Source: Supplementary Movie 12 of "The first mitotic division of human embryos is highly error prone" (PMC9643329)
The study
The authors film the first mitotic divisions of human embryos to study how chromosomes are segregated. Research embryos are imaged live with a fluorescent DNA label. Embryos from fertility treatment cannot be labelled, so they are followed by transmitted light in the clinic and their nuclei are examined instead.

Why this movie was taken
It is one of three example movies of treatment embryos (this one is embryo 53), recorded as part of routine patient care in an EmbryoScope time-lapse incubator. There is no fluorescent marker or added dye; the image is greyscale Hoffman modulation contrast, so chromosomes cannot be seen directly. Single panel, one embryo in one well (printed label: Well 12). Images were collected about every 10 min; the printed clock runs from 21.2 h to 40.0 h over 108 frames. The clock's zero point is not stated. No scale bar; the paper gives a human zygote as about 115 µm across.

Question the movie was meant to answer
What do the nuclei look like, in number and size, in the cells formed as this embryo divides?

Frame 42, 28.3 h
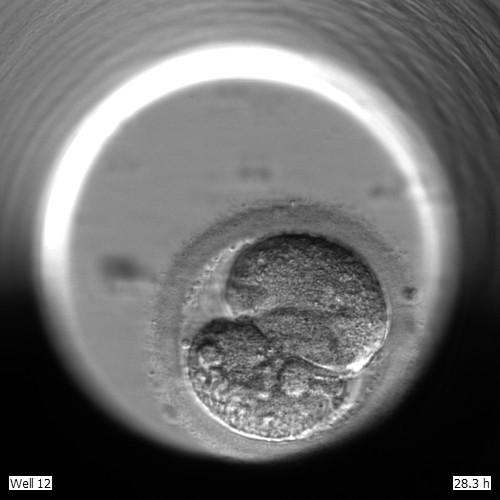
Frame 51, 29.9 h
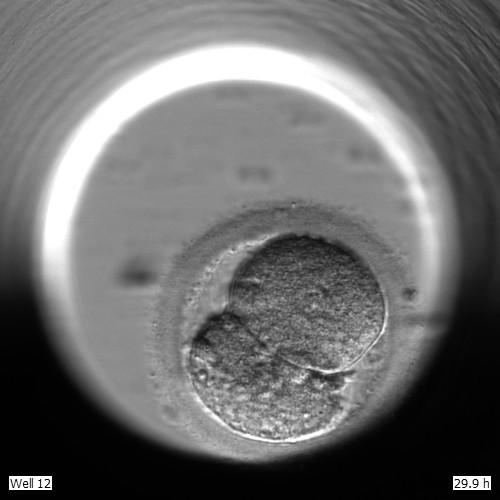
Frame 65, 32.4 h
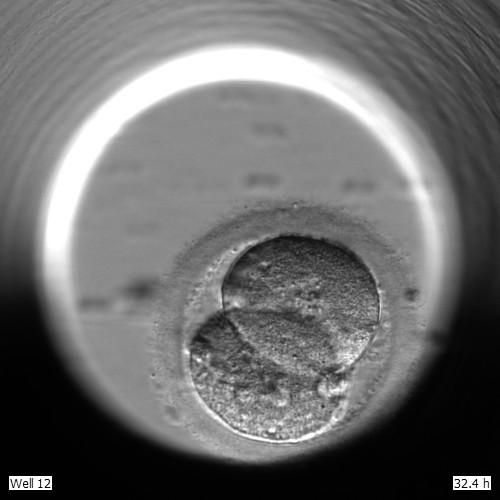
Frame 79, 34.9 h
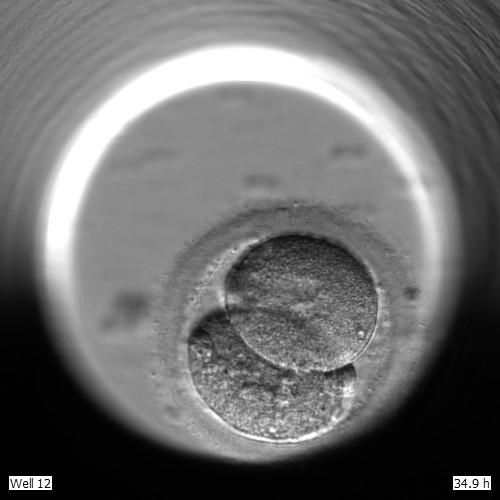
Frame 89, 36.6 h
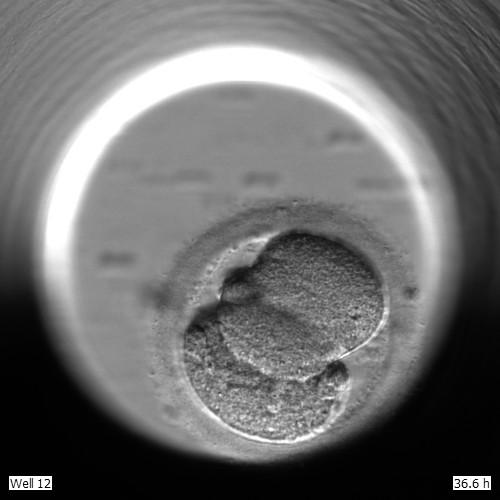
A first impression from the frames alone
A 25 µm central cluster resolves into many small bodies and vanishes before that cell cleaves. Seen: light and dark spots accumulate from about 29.4 h, look like separate small bodies near 34.0 h and a ring near 34.5 h, and are gone by 35.1 h, about 1.5 h before furrowing. Inference: loss timed to cell division favours nuclear material, possibly several small nuclei that together occupy the area of one pronucleus. Nucleolar bodies in one faint nucleus or an organelle cluster would look similar, so number and size remain unscored.

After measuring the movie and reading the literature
Spotty nuclear-like patch fades before second division
In one cell of a two-cell human embryo, a spotty central patch the size of roughly one nucleus appears after the first division and is lost within about 20 minutes, some 1.5 hours before that cell divides, as a nucleus would be; the images cannot show whether it is one nucleus, several, or something else.

What would settle this, a DNA or lamin label or other focal planes, is not in the file, so nuclear identity and number stay untested. All of what follows is one patch in one of two cells of one embryo.

The patch and its loss are real. Texture at the centre of the upper cell rises from frame 48 (29.4 h), peaks at 2.4 times nearby cytoplasm, and returns to background between frames 78 and 80, while focus landmarks hold steady. Its spots persist between frames (correlation 0.76, against 0.44 in control cytoplasm) until it vanishes (0.36). A furrow is first seen at frame 89, 90-110 min later.

The 'many small bodies' are not shown. Bright peaks are as narrow as ordinary grain and no denser than elsewhere. The patch is about 15-23 um across, and the ring at frames 76-78 has no closed rim.

The likeliest biology, by inference, is nuclear material losing its envelope ahead of the second mitosis. Pronuclei in this embryo fade the same way. Whether it is a fragmented nucleus or one faint nucleus with nucleolar bodies cannot be told: the 2 um spots are below the smallest nucleus the paper measured, 5.8 um, and the total size suits one nucleus, but no envelope is visible and the authors list the embryo as a nuclear variant.

Several results go against this reading. The interval to the furrow is at the short edge of the paper's 23 second mitoses, where summed Table S3 values run from 105 to 255 min. In the two control treatment movies a fainter central region seems by eye to go, but the spotty cluster is in 0 of 2; correlation does not fall in Movie 10, and in Movie 11 it falls at a control point as well. Bodies outside the pronuclei in this zygote also mostly fade at mitotic entry (not confirmed by automatic counting), so timing is not proof of a nucleus. Cytoplasm of the lower cell is even more persistent, 0.85-0.87.

The source paper classes the embryo as a variant and reports cohort nuclear sizes and rates, using focal planes this file lacks; a reviewer raised the same doubt about dots. Multinucleated and split two-cell nuclei are established in EmbryoScope series (PMC11805727; PMC9498959; PMC13490168) and multinuclei with DNA label (PMC11199590). Nothing new remains beyond one cell's time course.

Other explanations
(1) Single ordinary nucleus with scattered nucleolar bodies, about 38% (part of the 80%): for, total size and 2 um spots; against, no smooth rim, unlike this embryo's pronuclei, though one focal plane weakens that. (2) Organelle or vacuole cluster reorganised at mitosis, about 17%: for, several bright round bodies outside the pronuclei in this zygote (roughly ten by eye; four measured had bright cores of 3.8-5.0 um FWHM) distort and mostly fade at f14-20, at least one remaining to f28. Automatic counting could not isolate them (40 peaks at f4; 40-55 per frame f1-15, 26-39 f17-28), so their number and fading are visual only. Against: size and the timing fit a nucleus as well. (3) Defocus, noise or compression, under 3%: steady landmarks, persistence above control.

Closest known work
Nearest: PMC11805727 (opened): 2331 two-cell embryos by EmbryoScope; multinucleation 14.2%, split (fragmented) nucleation 5.8%; states the nucleus forms after first mitosis and remains until the second. Same optics and phenotype class; differs in being a cohort score, no DNA label. PMC11199590 (opened): DNA-labelled two-cell human embryos, 25 of 31 multinuclear with nuclei of various sizes; different embryos. PMC9498959 (opened): defines multinucleation and 'fractured nucleation'. PMC13490168 (opened): outcome by nuclear error class. PMC9643329 (opened): source. Left as new: nothing beyond a time course of texture in one cell.

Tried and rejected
Peak counting as body count: uninformative, equals control. Registered averages to find one envelope: none found, inconclusive because of the fold of the lower cell and one focal plane. First control texture trace dominated by cell rims. Correlation test in control movies: negative in Movie 10, ambiguous in Movie 11. Automatic count of zygote bodies: failed. Lower cell: texture 16.6-18.4 at f70-78, 15.5-17.8 at f80-85, 17.3-18.1 at f86-88, 15.2-16.9 at f90-91, so no comparable loss found there.

